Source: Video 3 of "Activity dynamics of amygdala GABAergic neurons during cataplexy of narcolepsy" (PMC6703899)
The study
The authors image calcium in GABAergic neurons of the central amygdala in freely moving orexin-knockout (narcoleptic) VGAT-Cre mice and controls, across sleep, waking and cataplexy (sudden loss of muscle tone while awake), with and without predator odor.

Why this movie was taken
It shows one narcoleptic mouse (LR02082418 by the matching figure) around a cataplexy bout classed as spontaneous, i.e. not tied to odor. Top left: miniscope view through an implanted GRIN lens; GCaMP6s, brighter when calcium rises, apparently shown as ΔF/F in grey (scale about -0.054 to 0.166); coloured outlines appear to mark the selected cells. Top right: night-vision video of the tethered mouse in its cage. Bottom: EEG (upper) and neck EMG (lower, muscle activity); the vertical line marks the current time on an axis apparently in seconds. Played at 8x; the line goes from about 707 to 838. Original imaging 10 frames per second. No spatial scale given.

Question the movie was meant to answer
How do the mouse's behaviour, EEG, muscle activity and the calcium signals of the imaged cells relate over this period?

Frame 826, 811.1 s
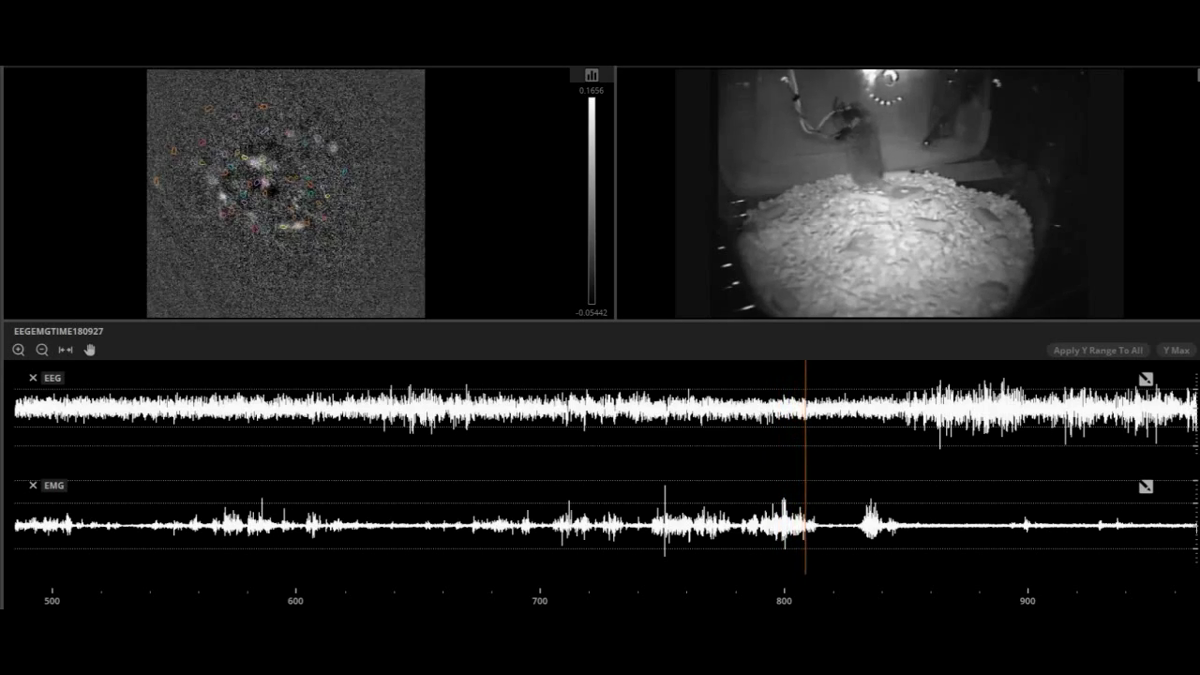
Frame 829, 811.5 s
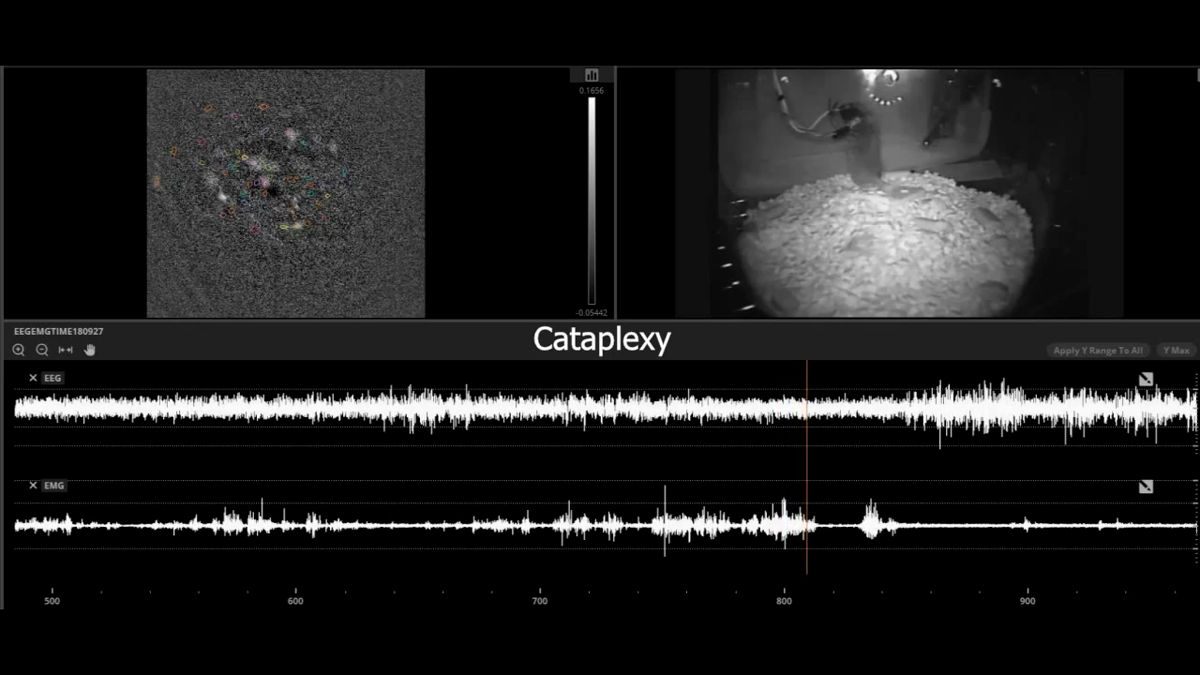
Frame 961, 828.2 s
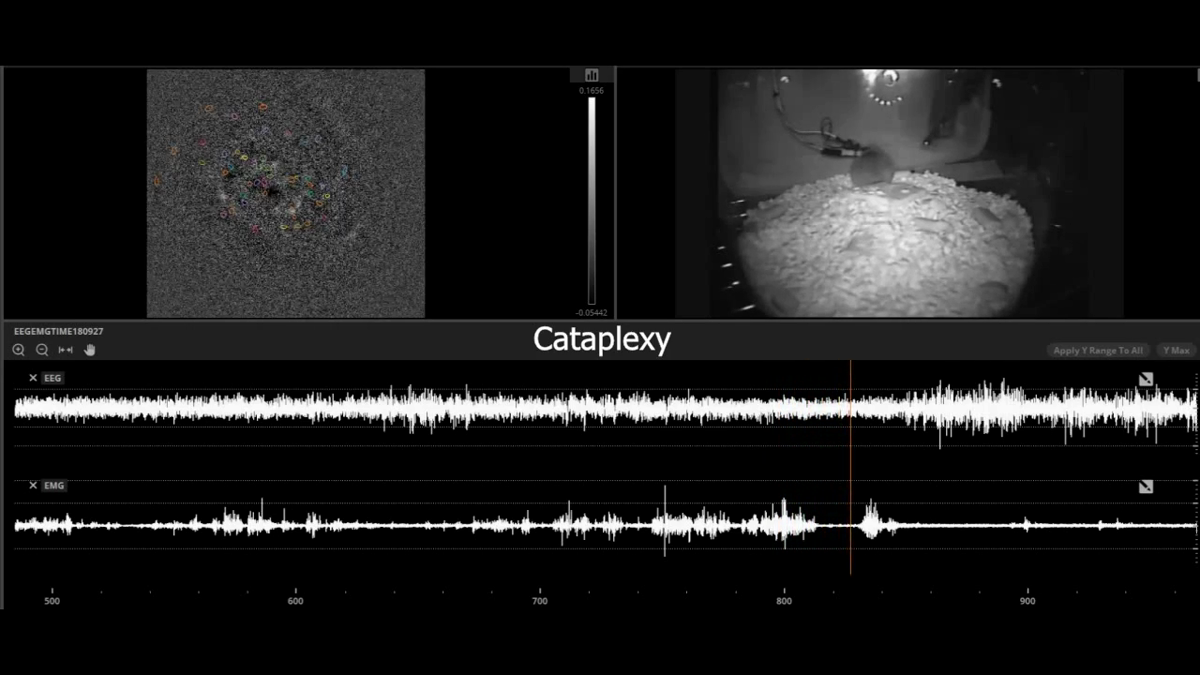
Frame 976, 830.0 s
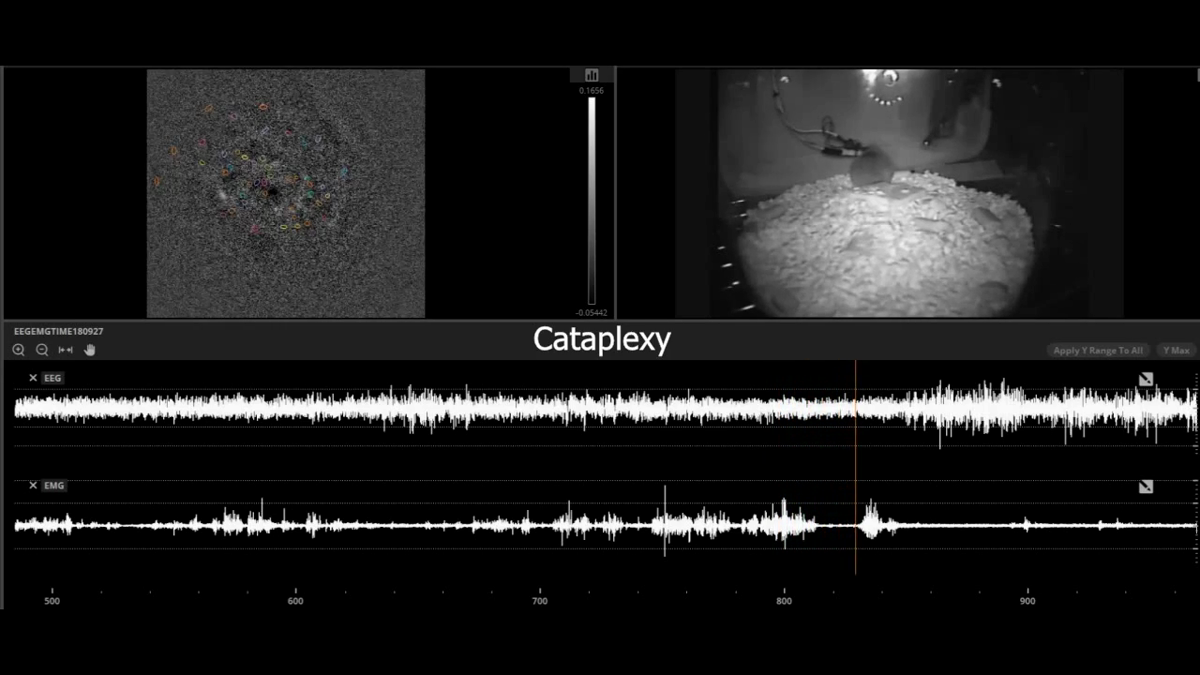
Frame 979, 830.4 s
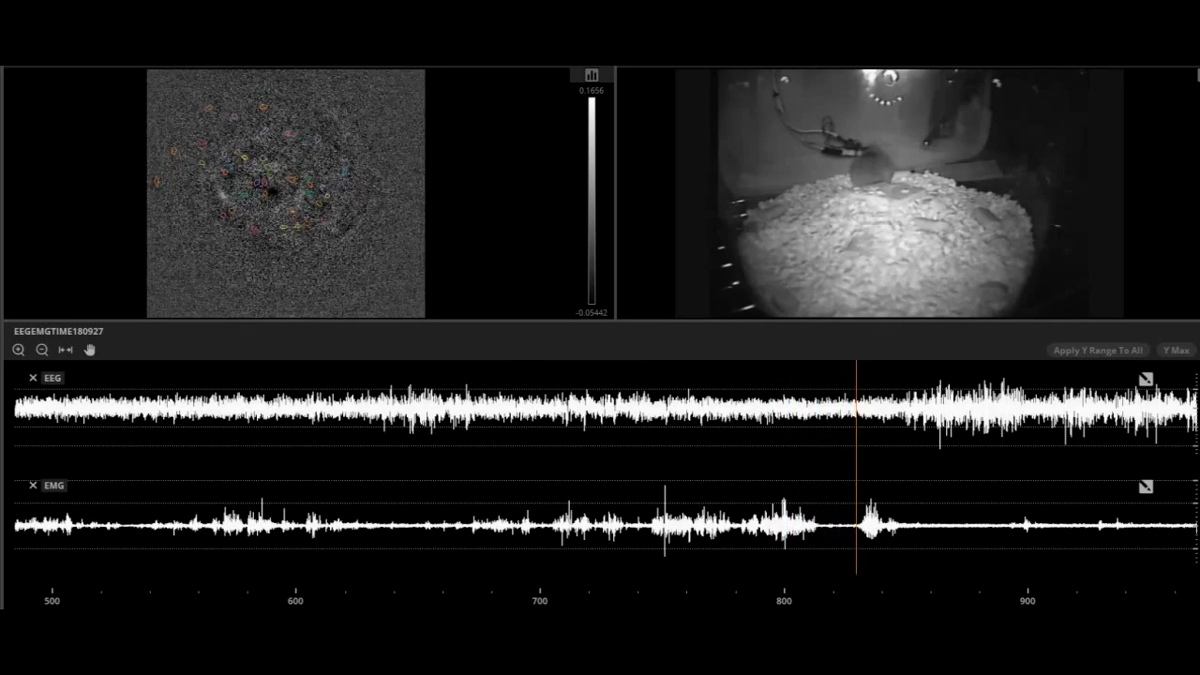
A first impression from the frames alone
A sparse amygdala flare starts about 2 s after collapse in a motionless, atonic mouse. Seen: collapse and flat EMG come at about 812.5-813 s on the display's clock. A low-cluster cell then brightens from about 814.8 s, stays bright to 818 s and is gone by about 821 s, with no visible body movement for most of that time. Movement artefact is therefore a weak explanation. Established: GCaMP6s lags firing by a few hundred milliseconds, too little to move this onset before the collapse. Inference: the flare cannot have started this attack. It could deepen or sustain atonia, report the animal's experience of paralysis, or be a REM-like phasic event. Atonia outlasts it by about 10 s, so continued strong firing of this cell is not needed for maintenance.

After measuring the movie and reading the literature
Known cataplexy-linked amygdala cell fires after collapse
In one attack in one narcoleptic mouse, an inhibitory amygdala neuron lights up about 1.5 to 2 seconds after the animal goes limp; the flare is real, but the paper already marks and plots it, and one event cannot show that its timing is more than chance.

Missing tests first: this rests on one spontaneous bout and one main cell. No other spontaneous bout is available as a movie, the traces could not be deconvolved, and nothing here tests cause.

The flare is real. On the display's cursor clock the mouse stops moving at about 812.7-813.1 s and its neck EMG goes flat at 813.1 s. A compact cell low in the field jumps at 814.7 s, stays bright to about 817 s and is near its earlier level by about 821 s; tone returns near 831 s. The tissue shifts by no more than 0.1 pixel across the onset. A slight video change coincides with the onset frame, but it is diffuse and looks like compression; a true small head or tether movement comes later. Only one other spot makes a clear jump.

Several measurements cut against the first reader's emphasis. The same spot had a transient about half as large 4-5 s before collapse. Eight spots were bright in the seconds before collapse and three during the flare. And in 5 of 36 earlier waking windows some spot made a jump of at least 80 grey levels, two of them as large as this one. For this cell the jump is unique in the movie, but a flare somewhere soon after collapse is not rare enough for one bout to prove a link.

So this flare came too late to start this bout, but the cell is not cleared of a role in onset. That it fades about 10 s before recovery suggests that a continued large signal is unnecessary for atonia. Deepening paralysis, sensing it, or a REM-like event are untested; the paper says that no SC-ON cells were active in REM sleep.

The event is already published. Figure 4C marks cell 11 as spontaneous-cataplexy-ON, and the figure supplement shows it reaching a Z-score near 20 about two seconds after the start line, with a smaller bump before. The Figure 5A inset plots the bout on its own axis: rise at about 2-2.5 s, peak near 3 s. Cells 8 and 11 lie side by side there, as in the movie. The authors do not state the lag in the passages I read.

In Video 4, same mouse but odour-linked cataplexy, the cell stays at 11 grey levels or below in the bout, while a visible bright cell measures 181, as their non-overlap claim predicts. Dog amygdala units active during cataplexy, known to me here through a review, are the nearest precedent.

Verdict: observation confirmed, interpretation partly supported, already in the source paper, low interest.

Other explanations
1. Chance timing of a sporadic transient. For: one bout; 5 of 36 waking windows contain a comparable jump in some cell, so about 14% per window. Against: largest jump of this cell in the movie, and the paper scores it SC-ON. Not excluded; about 20%.
2. Movement or focus artefact. For: recent fall. Against: shift <=0.1 px, no localised video movement at onset, only two spots change. About 2%.
3. Out-of-focus light or crosstalk. For: a companion spot jumps together, dark surround from spatial processing. Against: compact bright core at an outlined cell. About 5% for the main cell; open for the companion and upper spots.
4. Timing offset between streams. For: stepped display, synchronisation unverified. Against: camera and EMG give the same collapse time within about 0.5 s, and Figs 4C and 5A show about the same lag. Enough to reverse the order: about 5%.
5. REM-like phasic event. For: atonia. Against: the paper says no SC-ON cells were REM-active. About 10%; no REM movie to test it.

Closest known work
PMC6703899 (source, opened): same cell, same event, plotted and labelled SC-ON. Left as new: only the wording of the lag, which its Fig 5A already shows.
PMC10230954 (opened, passages): review describing dog amygdala single units active during cataplexy (Gulyani et al. 2002, original not opened); same kind of cell, timing not given in the passages read.
PMC7196720 (opened, passages): same method in hypothalamic MCH neurons of narcoleptic mice; no cataplexy-ON cells.
PMC8896372 (opened, passages): photometry of putative orexin neurons, rise before onset and fall during cataplexy; different cells, opposite timing.

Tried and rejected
Movement, saturation and confusion with the left neighbour do not explain the flare. The linear clock was rejected for the cursor position. A count based on coloured outlines merged the cells into 23 blobs and scored the visible flare only 2.7, so it failed its own positive control and was discarded; it was replaced by a spot-based jump test that finds the flare. Literature searches found no closer paper than the source.

